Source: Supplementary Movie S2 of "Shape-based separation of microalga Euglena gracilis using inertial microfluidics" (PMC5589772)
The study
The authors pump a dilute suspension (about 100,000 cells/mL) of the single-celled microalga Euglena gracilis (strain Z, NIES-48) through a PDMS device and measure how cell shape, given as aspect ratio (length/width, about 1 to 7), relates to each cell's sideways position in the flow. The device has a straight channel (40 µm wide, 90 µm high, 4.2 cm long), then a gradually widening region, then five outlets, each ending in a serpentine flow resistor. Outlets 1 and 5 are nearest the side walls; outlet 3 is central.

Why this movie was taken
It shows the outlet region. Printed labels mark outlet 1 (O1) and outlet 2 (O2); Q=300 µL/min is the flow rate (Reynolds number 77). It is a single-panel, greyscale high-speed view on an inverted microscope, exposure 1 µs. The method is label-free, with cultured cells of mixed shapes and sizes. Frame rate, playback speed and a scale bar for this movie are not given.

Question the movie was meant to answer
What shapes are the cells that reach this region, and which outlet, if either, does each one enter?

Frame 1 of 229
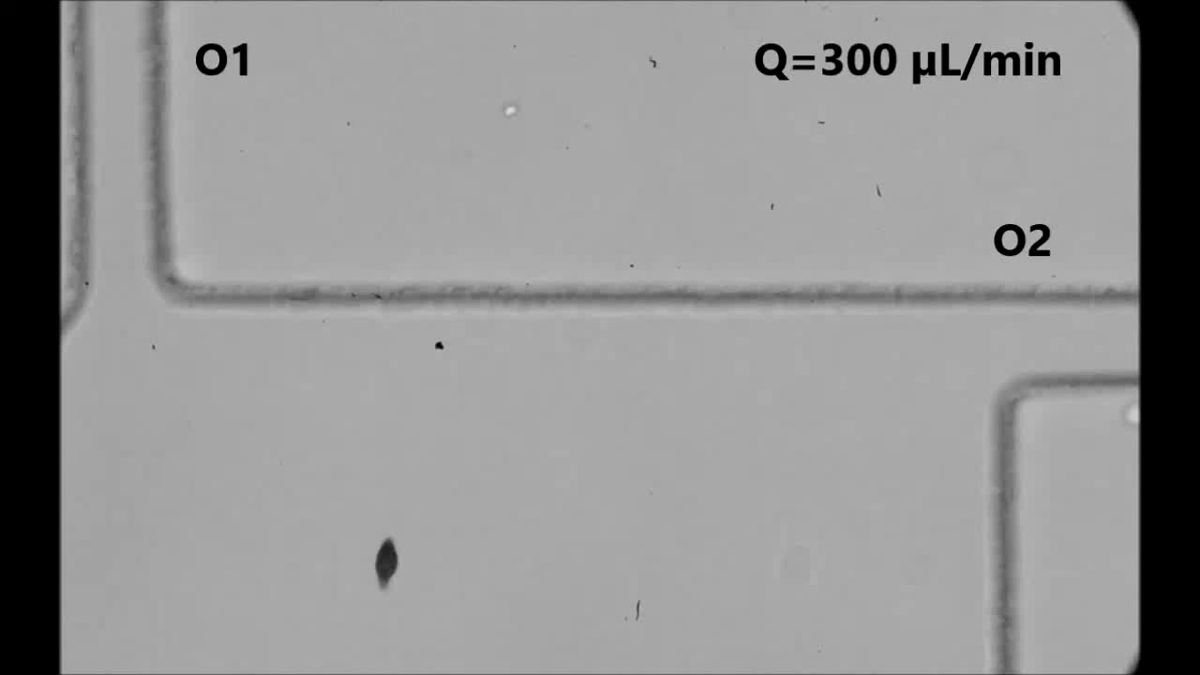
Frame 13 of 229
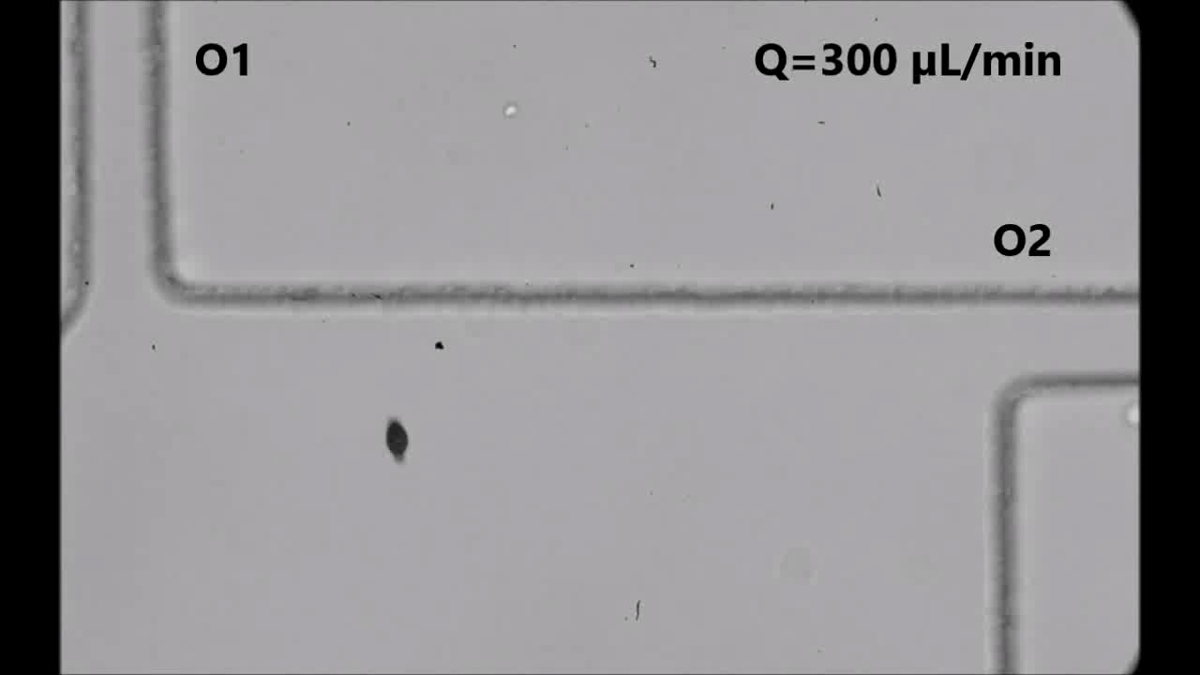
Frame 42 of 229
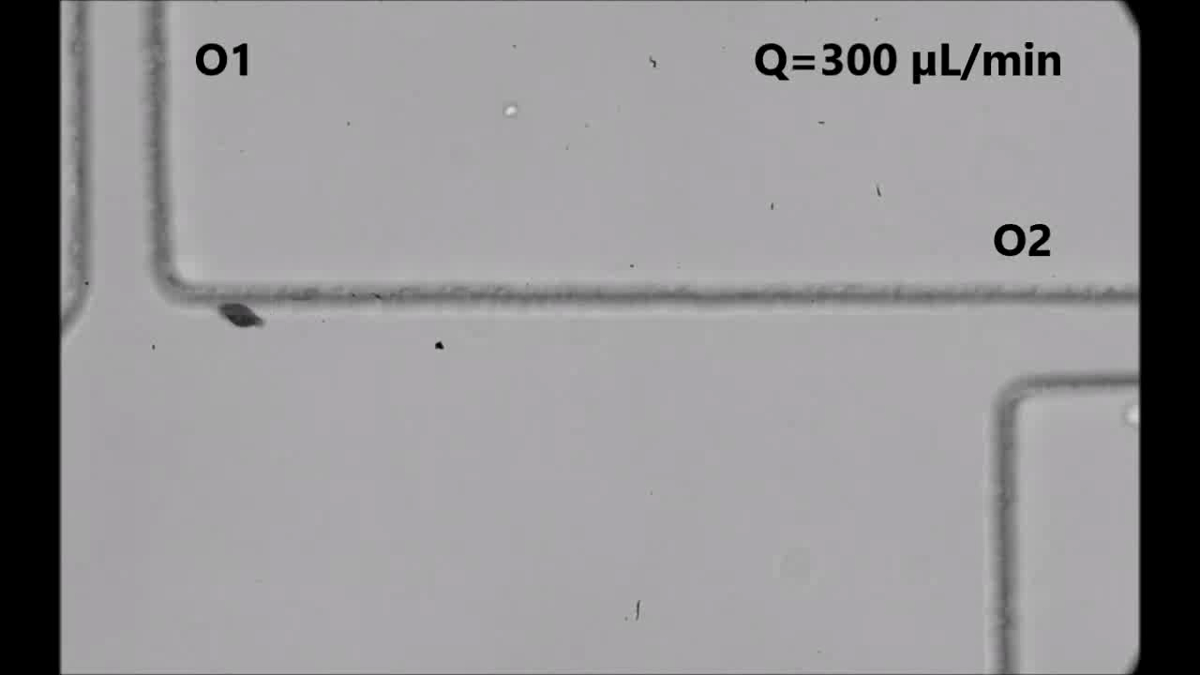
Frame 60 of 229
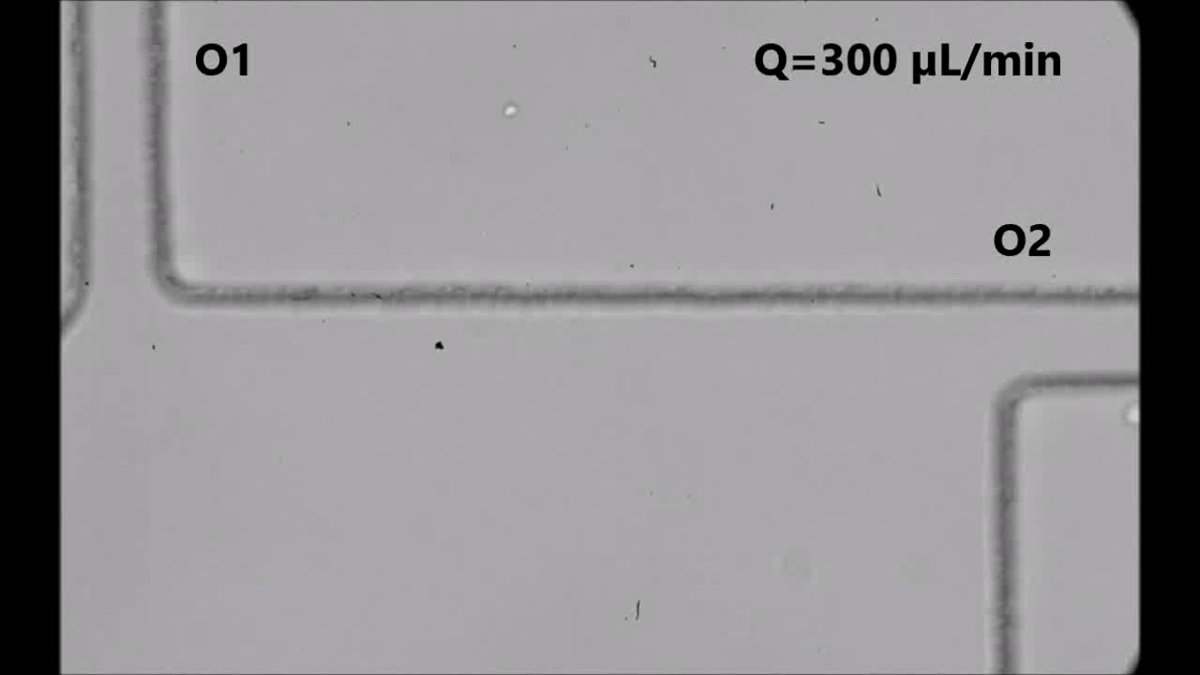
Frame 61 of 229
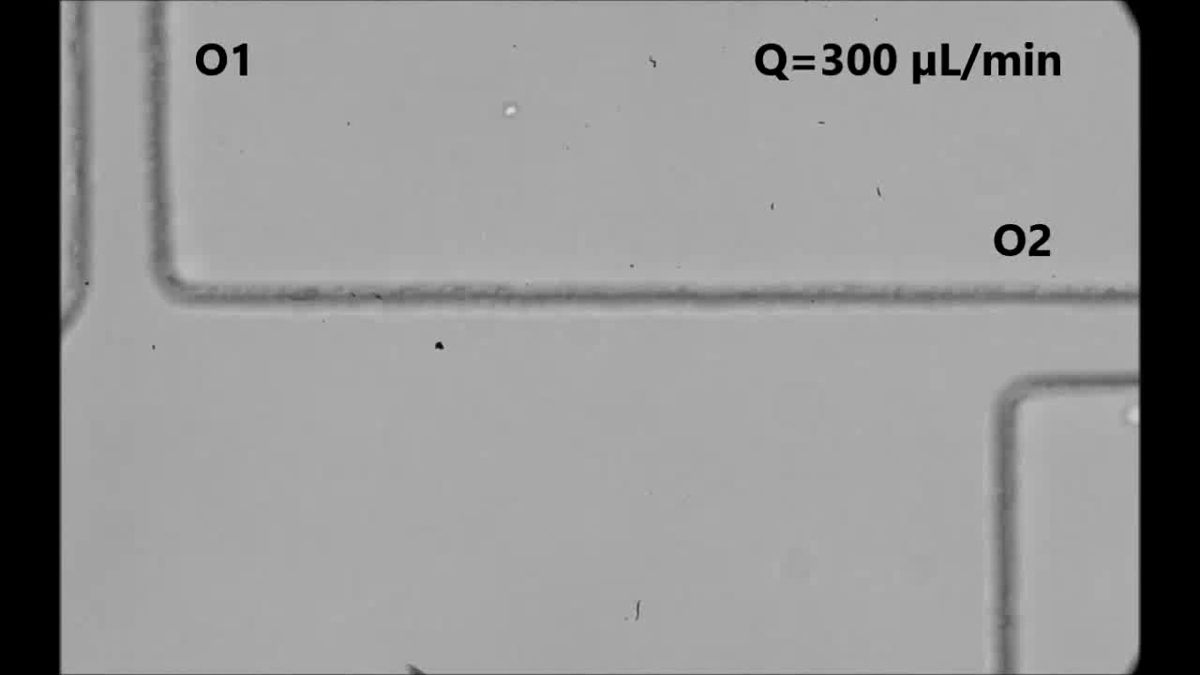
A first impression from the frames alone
Sideways position looks graded with elongation, not just split into two classes. Seen: at a matched distance before the split, the order from the side wall inward is roughly second round cell, first round cell, plump spindle, first slender cell, last slender cell, blunt rod, tapered cell, longest dark spindle. By eye this follows increasing aspect ratio (about 1, 1, 2, 4, 4, a little over 4, 4.5, 4.5). The notes report only which outlet each cell took, which hides this ordering. Inference: the widening region may keep a continuous shape-to-position map, so more, narrower outlets could resolve shape more finely. Caveats: there are only eight possibly selected cells, and length and rotational diameter rise with aspect ratio.

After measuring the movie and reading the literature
Longer Euglena travel nearer the channel centre
Among the eight algal cells in this movie, the more elongated ones flowed closer to the middle in a graded order, which the source paper had already measured and plotted as its main result.

What these movies cannot test comes first: the force that moves the cells, aspect ratio apart from length, and whether more outlets would sort more finely. One available check also came out against the finding: movie S3 shows no ordering by aspect ratio (7 of 15 pairs, 6 cells).

In the movie itself the reader's order is exact. Eight of eight cells were tracked; from side wall inward their aspect ratios are 1.06, 1.03, about 2.2, 4.11, 4.11, 4.57, 4.93 and 5.11, at 215 to 901 px. Of 28 cell pairs, 26 follow aspect ratio (25 follow length), and the result survives changes of threshold, line and leaving out any one cell (rho 0.93-0.98). Order beyond two classes rests on the five outlet-2 cells (p = 0.017); the three outlet-1 cells show none (p = 0.33). The gradient is loose: two cells of aspect ratio 4.11 lie 210 px apart, two round cells 141 px, and the larger round cell is nearer the wall. Pixel gaps near the divider are stretched by the slowing flow (inference).

Movie S1, upstream, repeats the trend in ten cells (41 of 45 pairs, rho -0.92), though its four cells between 1.2 and 5 are unordered and one of 4.72 lies among the round cells. In S3 a pale, thin cell of 6.4 skirts the divider and a club-shaped cell of about 4 enters outlet 3.

Length remains a live alternative. With length held, aspect ratio explains more in the main movie and S1; but length orders S3 better, is slightly better among S1's elongated cells, and leads in the pooled fit, where both intervals cross zero. These movies cannot decide.

The paper already reports the gradient. Its text says distance to the centreline falls with aspect ratio in straight and widening regions; Figures 3f and 4c,d plot it over seven levels, Figures S1 and S2 extend it, and Figure 5c overlays similar cells at these outlets in this order. The Discussion suggests changing the number and position of outlets. Figure 1 and Figures S3 and S4 do not bear on it. The nearest other paper opened, a 2021 review, replots these data and says it is unclear whether aspect ratio or confinement is responsible.

The observation is therefore confirmed for these eight cells. A graded map is supported mainly by the paper's plots; finer sorting is untested, and overlap at aspect ratios 3-6 suggests limits. Nothing new is established. Interest is low.

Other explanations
(1) Two classes only, order within a class by chance: about 20% for this movie taken alone, about 4% for the device. For: small n, possibly chosen cells, post hoc; O1 not ordered; S3 not ordered. Against: O2 p = 0.017, S1 overall, Figs 3f and 4c.
(2) Length (rotational diameter), not AR, sets position; compatible with a gradient and undecided, about 50%. For: the paper's own mechanism; in S3 length gives rho -0.77 (p=0.07) against 0.09 for AR; among 7 elongated S1 cells length is slightly better, -0.89 against -0.86; pooled fit of 24 cells gives length 0.74, AR 0.16, with intervals crossing zero for both. Against: with length held, AR keeps a partial rank correlation in S2 (0.77) and S1 (-0.59), length little (-0.21, 0.03); pooled fit without S3 favours AR (1.23 against -0.30), though AR and length correlate at 0.96 there.
(3) Area or projected volume: unlikely; rho 0.76 and -0.40 overall, 0.1 within O2. Width: -0.86 overall, -0.4 within O2.
(4) Artefact of threshold or line: rejected for the order. Selection of clips by the authors cannot be tested. Tilt out of the plane (inferred for the spindle) makes AR a lower bound.

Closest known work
PMC5589772 (source; opened): same cells, device and graded AR-to-position relation, on far more cells. Differs only in not testing order within an outlet or AR against length.
PMC8000912 (review, 2021; opened): nearest other paper. It says Hur et al. found position set by rotational diameter, replots this paper's E. gracilis data, notes that they deviate from the general curve, and says it is 'still not clear' whether AR or confinement causes the separation. So the length confound is in print too.
Masaeli 2012 and Hur 2011: known only through these two papers, not opened. PMC9611947: search opening only, not opened.
Left as new: nothing established; only a within-outlet ordering in 5 cells.

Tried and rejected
In a check the S1 centreline (281 px, a printed label taken for a wall) and S3 axis (432 px, a guess) were wrong; those correlations and the S1 speeds are discarded. Wall profiles gave 332.5 and 372 px, used in a check. In S3 one club-shaped cell was split into two tracks and counted once; the pale cell never crosses the matched line, so its 430 px is its distance on entering the frame at x about 600: it is given the outermost rank by assumption about its upstream path, and the S3 correlations depend on it. Area and volume rejected as drivers in S2. Bootstrap of AR against length unstable. Threshold, line choice and leave-one-out did not change the order. A search for equal-confinement tests found nothing relevant. Near-identical successive frames are common but do not affect path positions.

